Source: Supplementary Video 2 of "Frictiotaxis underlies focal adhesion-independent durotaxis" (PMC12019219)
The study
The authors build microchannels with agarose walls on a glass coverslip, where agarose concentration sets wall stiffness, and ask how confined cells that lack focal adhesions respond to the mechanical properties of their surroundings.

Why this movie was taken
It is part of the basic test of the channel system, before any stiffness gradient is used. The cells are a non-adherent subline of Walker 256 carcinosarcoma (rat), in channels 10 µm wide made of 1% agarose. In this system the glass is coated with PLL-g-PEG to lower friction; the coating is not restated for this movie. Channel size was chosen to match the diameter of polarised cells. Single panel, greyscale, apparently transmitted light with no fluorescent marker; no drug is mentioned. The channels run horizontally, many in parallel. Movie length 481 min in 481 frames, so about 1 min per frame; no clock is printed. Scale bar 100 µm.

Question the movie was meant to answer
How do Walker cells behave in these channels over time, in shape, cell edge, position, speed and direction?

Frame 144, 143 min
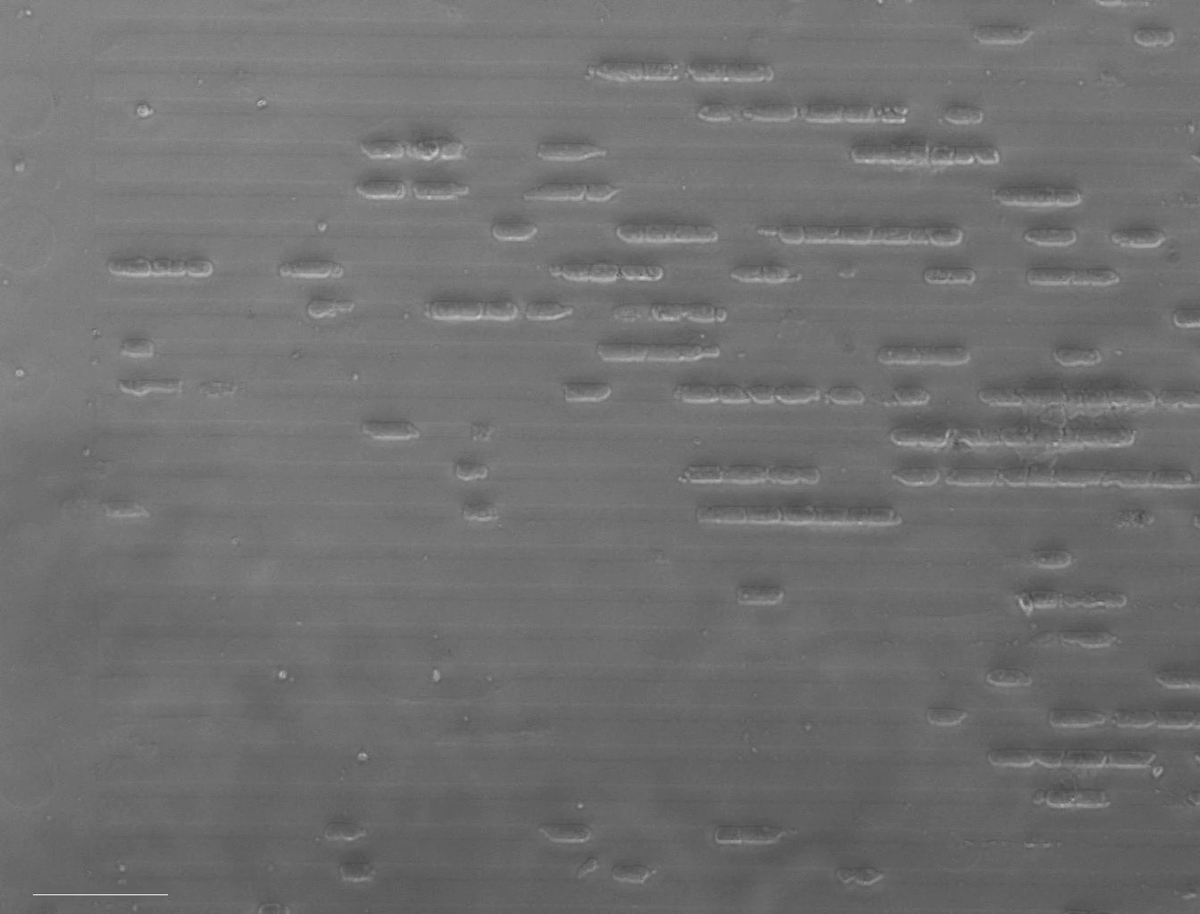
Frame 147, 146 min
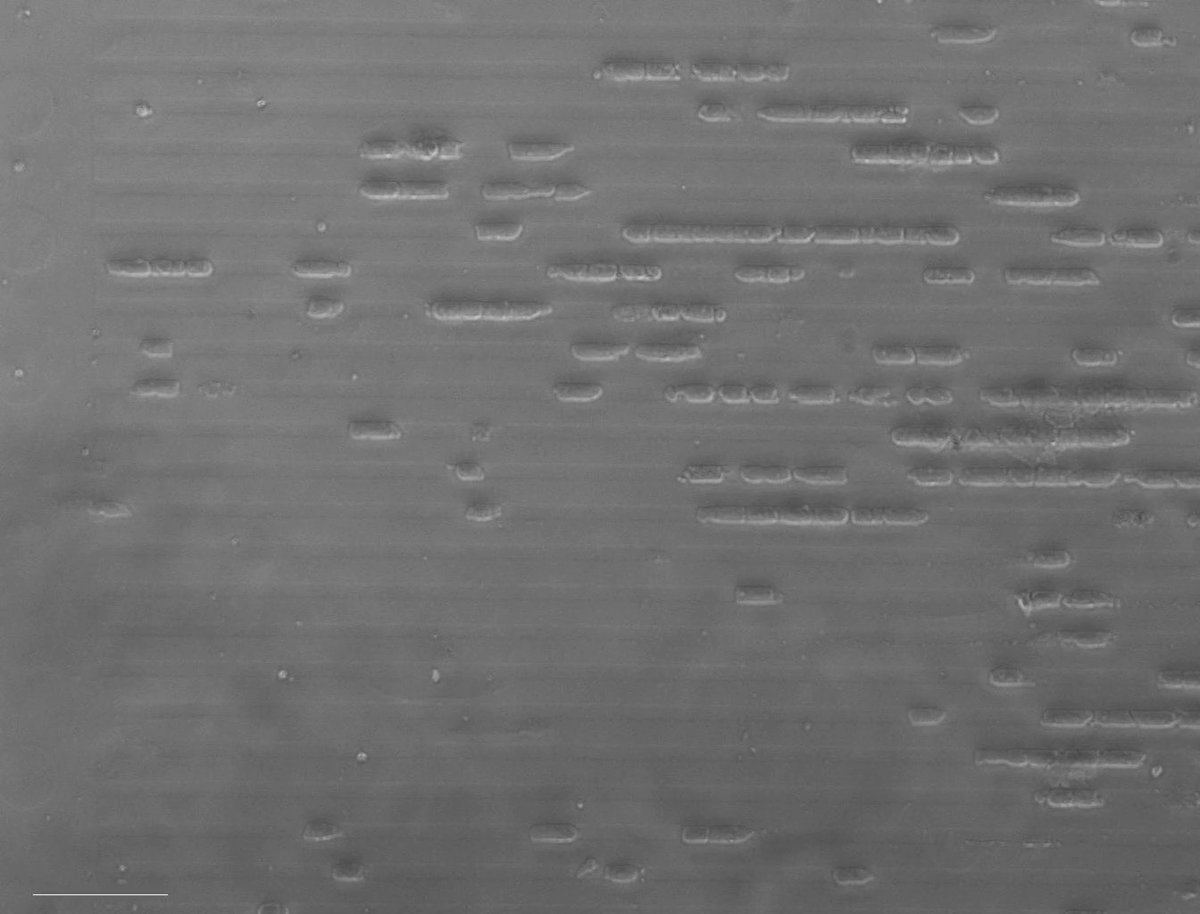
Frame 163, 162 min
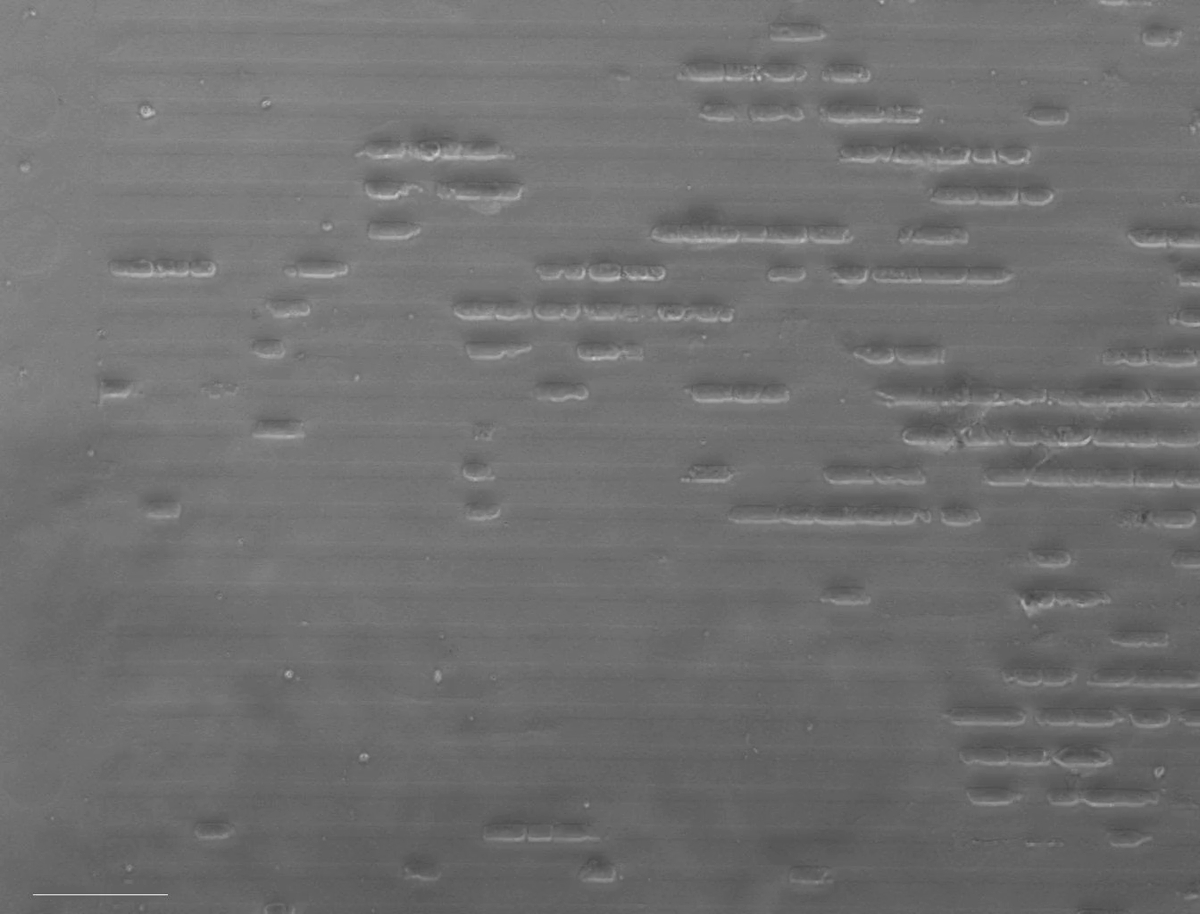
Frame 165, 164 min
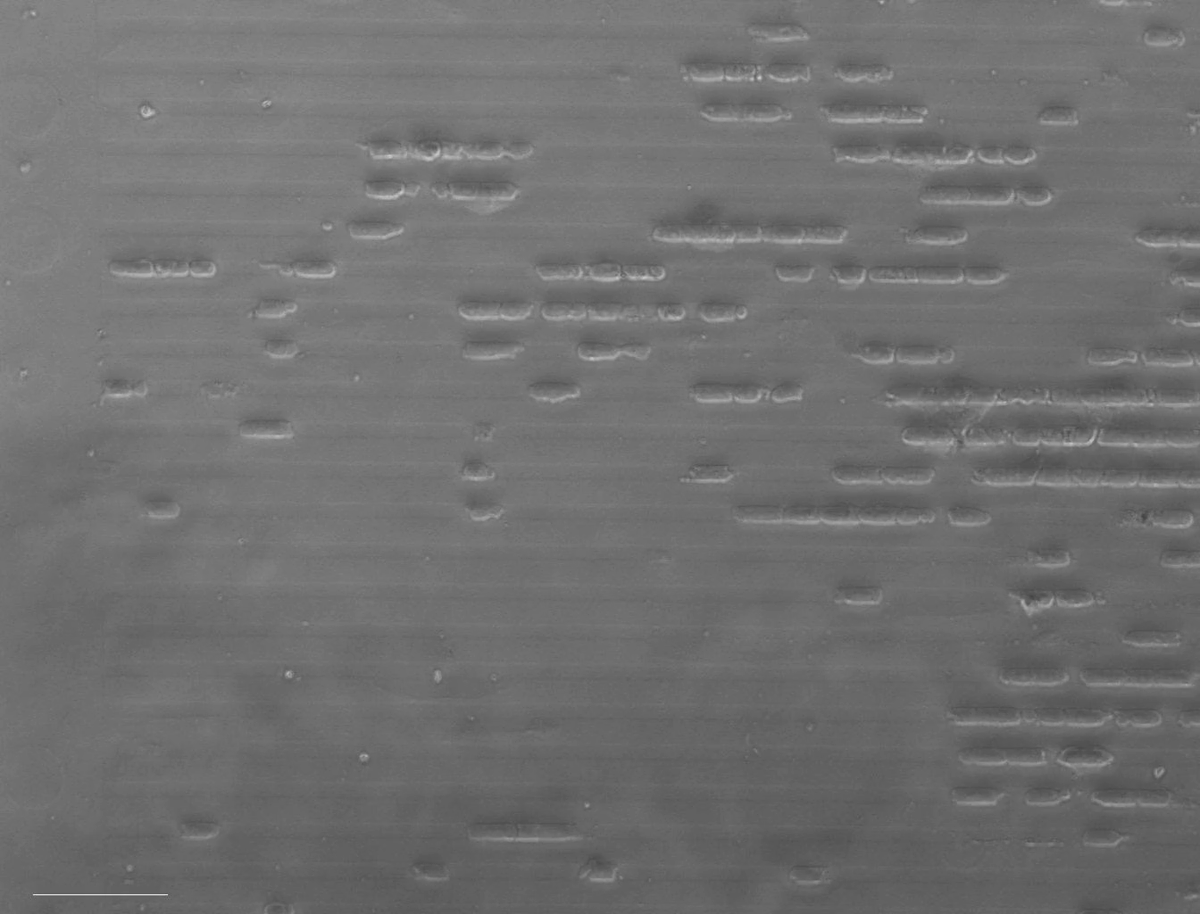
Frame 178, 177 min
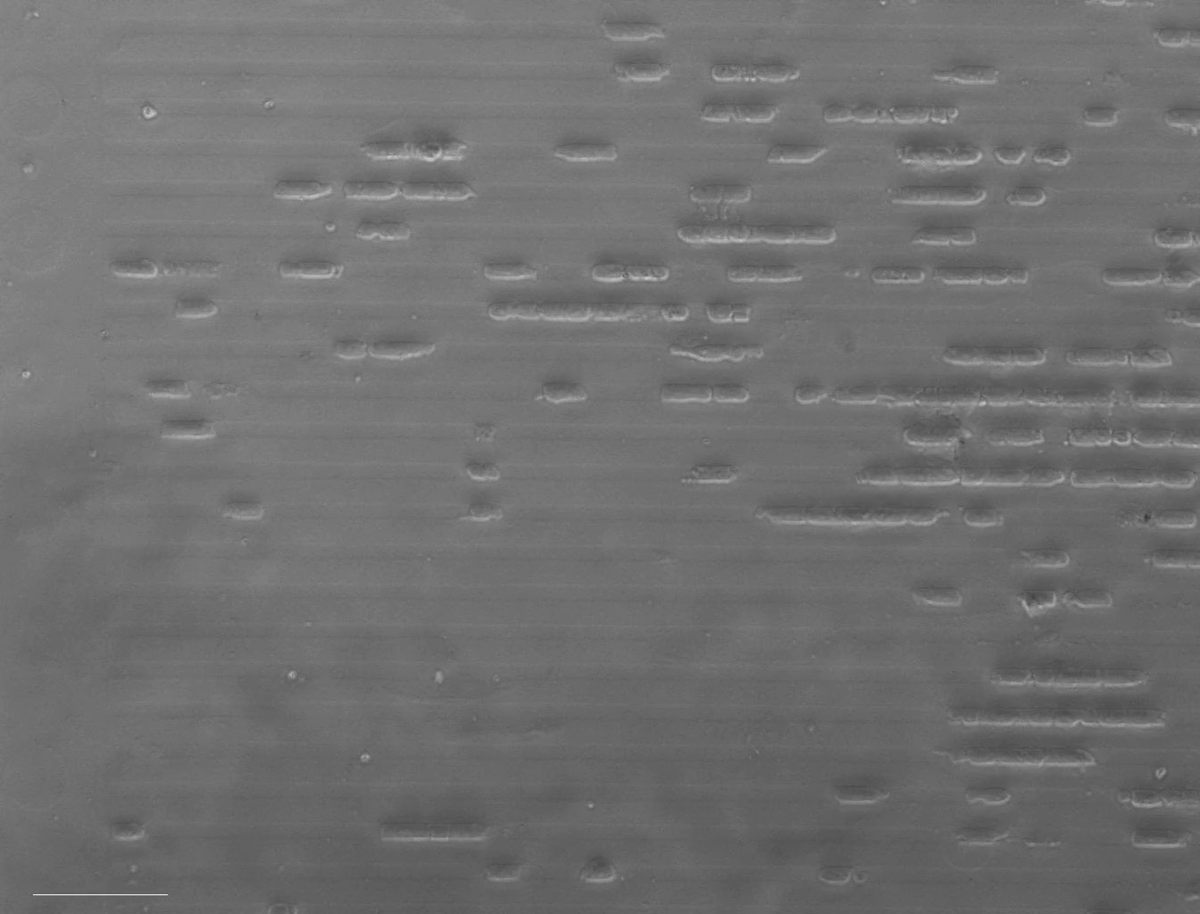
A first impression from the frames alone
Packed trains extrude whole cells across agarose walls, and the cells then migrate. Seen: four transfers, completed at about 127, 187, 223 and 239 min. Each follows train shortening or bulging, then a fan or cap in the next channel, then a free capsule. Tethers can last several minutes. At least three escaped cells move afterwards. Other fans withdraw (about 442 and 461 min), so there may be a pressure threshold. Inference: the summed force of motile cells opens the agarose-glass interface. This matters because single-cell stresses in this focal-adhesion-free mode are reported to be very low, so either trains add up force or hydrostatic pressure does the work.

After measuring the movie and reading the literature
Crowded cells cross walls between gel channels
In one movie of tumour cells in soft gel channels, at least five times a cell from a crowded row slipped across the gel wall into the next channel, so the channels are not always isolated tracks, but what opens the way was not tested.

In one movie, at least five whole-cell transfers between neighbouring channels are convincing, at four sites. In two of the five I tracked the cell migrating afterwards. In the clearest, a train thickens at frames 204-209, a translucent fan crosses the roughly 20 µm wall, and a capsule appears at frame 212 in an empty stretch of the next channel, joined by a bridge. It grows from 22 to 62 px by frame 220, crawls right, reverses and returns. The second, upward, emerges at frame 234 and also moves and turns. The others are at frames 86-100, 112-130 and 166-188. Further fans cannot be assigned cell by cell, and one withdraws. One left-edge case is only a detour round a channel end.

What opens the way is not shown. The tests that would decide it, depth sections, bead-loaded walls, inhibitors and other gel stiffness, cannot be run on this movie. The likely route is the seam between agarose and glass, since Fig. 1a shows agarose resting on glass and the Methods describe a bond loaded with a 0.5 g slide. A wall already loose remains a strong rival: two transfers share a site next to debris.

The test for crowding is not robust. Sources were longer than expected with one segmentation (mean rank 0.71, p 0.045) but not with another (0.59, p 0.24), which missed one source altogether. No source was a lone cell, 0 of 5, but chance alone gives that with probability 0.18 or 0.07. One source held only about two to three cells. The first train was equally short at other times without an assigned transfer, so shortening does not predict crossing. A lone cell also bulges over its wall without crossing. I therefore drop the pressure threshold and keep crowding as an open cause.

The paper states that cells do not deform the substrate, from beads around one cell over 620 s, and that cells are not compressed, from footprints of 75 cells per condition. A reviewer asked for more careful evidence on this point. I found no mention of crossing in what I read; Figs 3-7 were not opened. The movie does not refute the single-cell test, but shows that channels in this preparation were not always isolated. Videos 1, 3 and 4 lack crowding, so repetition is untested.

Dendritic cells are known to lift agarose (PMC12307229). What is left as new is whole-cell passage between moulded channels from packed rows, not found in five searches: a new case of a known kind.

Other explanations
Causes can combine, so percentages overlap.
1. Walls already loose at those places (about 45%). For: E0 and E1 share one site next to fixed debris, with more fans in the same zone. Against: E4, E7, E10 lie elsewhere. Untested: bond state.
2. Summed force of the train (about 15%). For: mean rank 0.71 with one segmentation. Against: E1 source is 98-111 px (73-82 µm), about two to three cells; rank test fails with the other segmentation; the E7 train was as short at other times without a transfer.
3. Active probing by a cell lifting the gel (about 25%). For: E7's tip crosses in some 3-4 min, near the 5-6 µm/min of Fig. 2e; a lone cell bulges over its wall at frames 410-461 without crossing. Against: E4 has fans on both sides.
4. Optical halo or focus artefact (under 3%). A new capsule in an empty channel then migrates.
5. Detour round a channel end: true at the left edge only.
6. Division (under 3%): a bridge is seen across the wall.

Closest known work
Nearest opened: PMC12307229 (passages). Dendritic cells under 0.5-1% agarose lift the gel and displace beads with a central actin pool. Same: migrating cells lift agarose. Differs: unpatterned gel, single leukocytes. Left as new: passage of whole cells from packed rows between moulded channels.
PMC6510777 (opened in passages): densely packed T cells in channels; no wall crossing in the passages read.
PMC12140350 (abstract only): neutrophils deform a liquid-liquid barrier; along the channel, not across a wall.
PMC2645686 and PMC2364140 (abstracts only): growing spheroids load agarose; growth, not migration.
PMC12019219 (source): states that under-agarose cells must deform their substrate, and shows larger footprints there.

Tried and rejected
Detector of wall-spanning texture: flagged the left-end detour and debris, missed faint fans; not used for counts.
Phase correlation and block matching for drift followed cells or stripes; replaced by speck tracking. Right-hand rows before frame 100 remain poorly aligned.
First channel grid had the wrong pitch, corrected in a check.
First length-rank test mixed 11 hand-picked onsets, with attempts and unassignable cases (mean 0.69); replaced by five transfers with frame matching, which weakened the result.
First claim that E7's train shortened before transfer: narrowed, because the same length occurs without transfer.
E10 train length by segmentation: merged or limited by the crop.

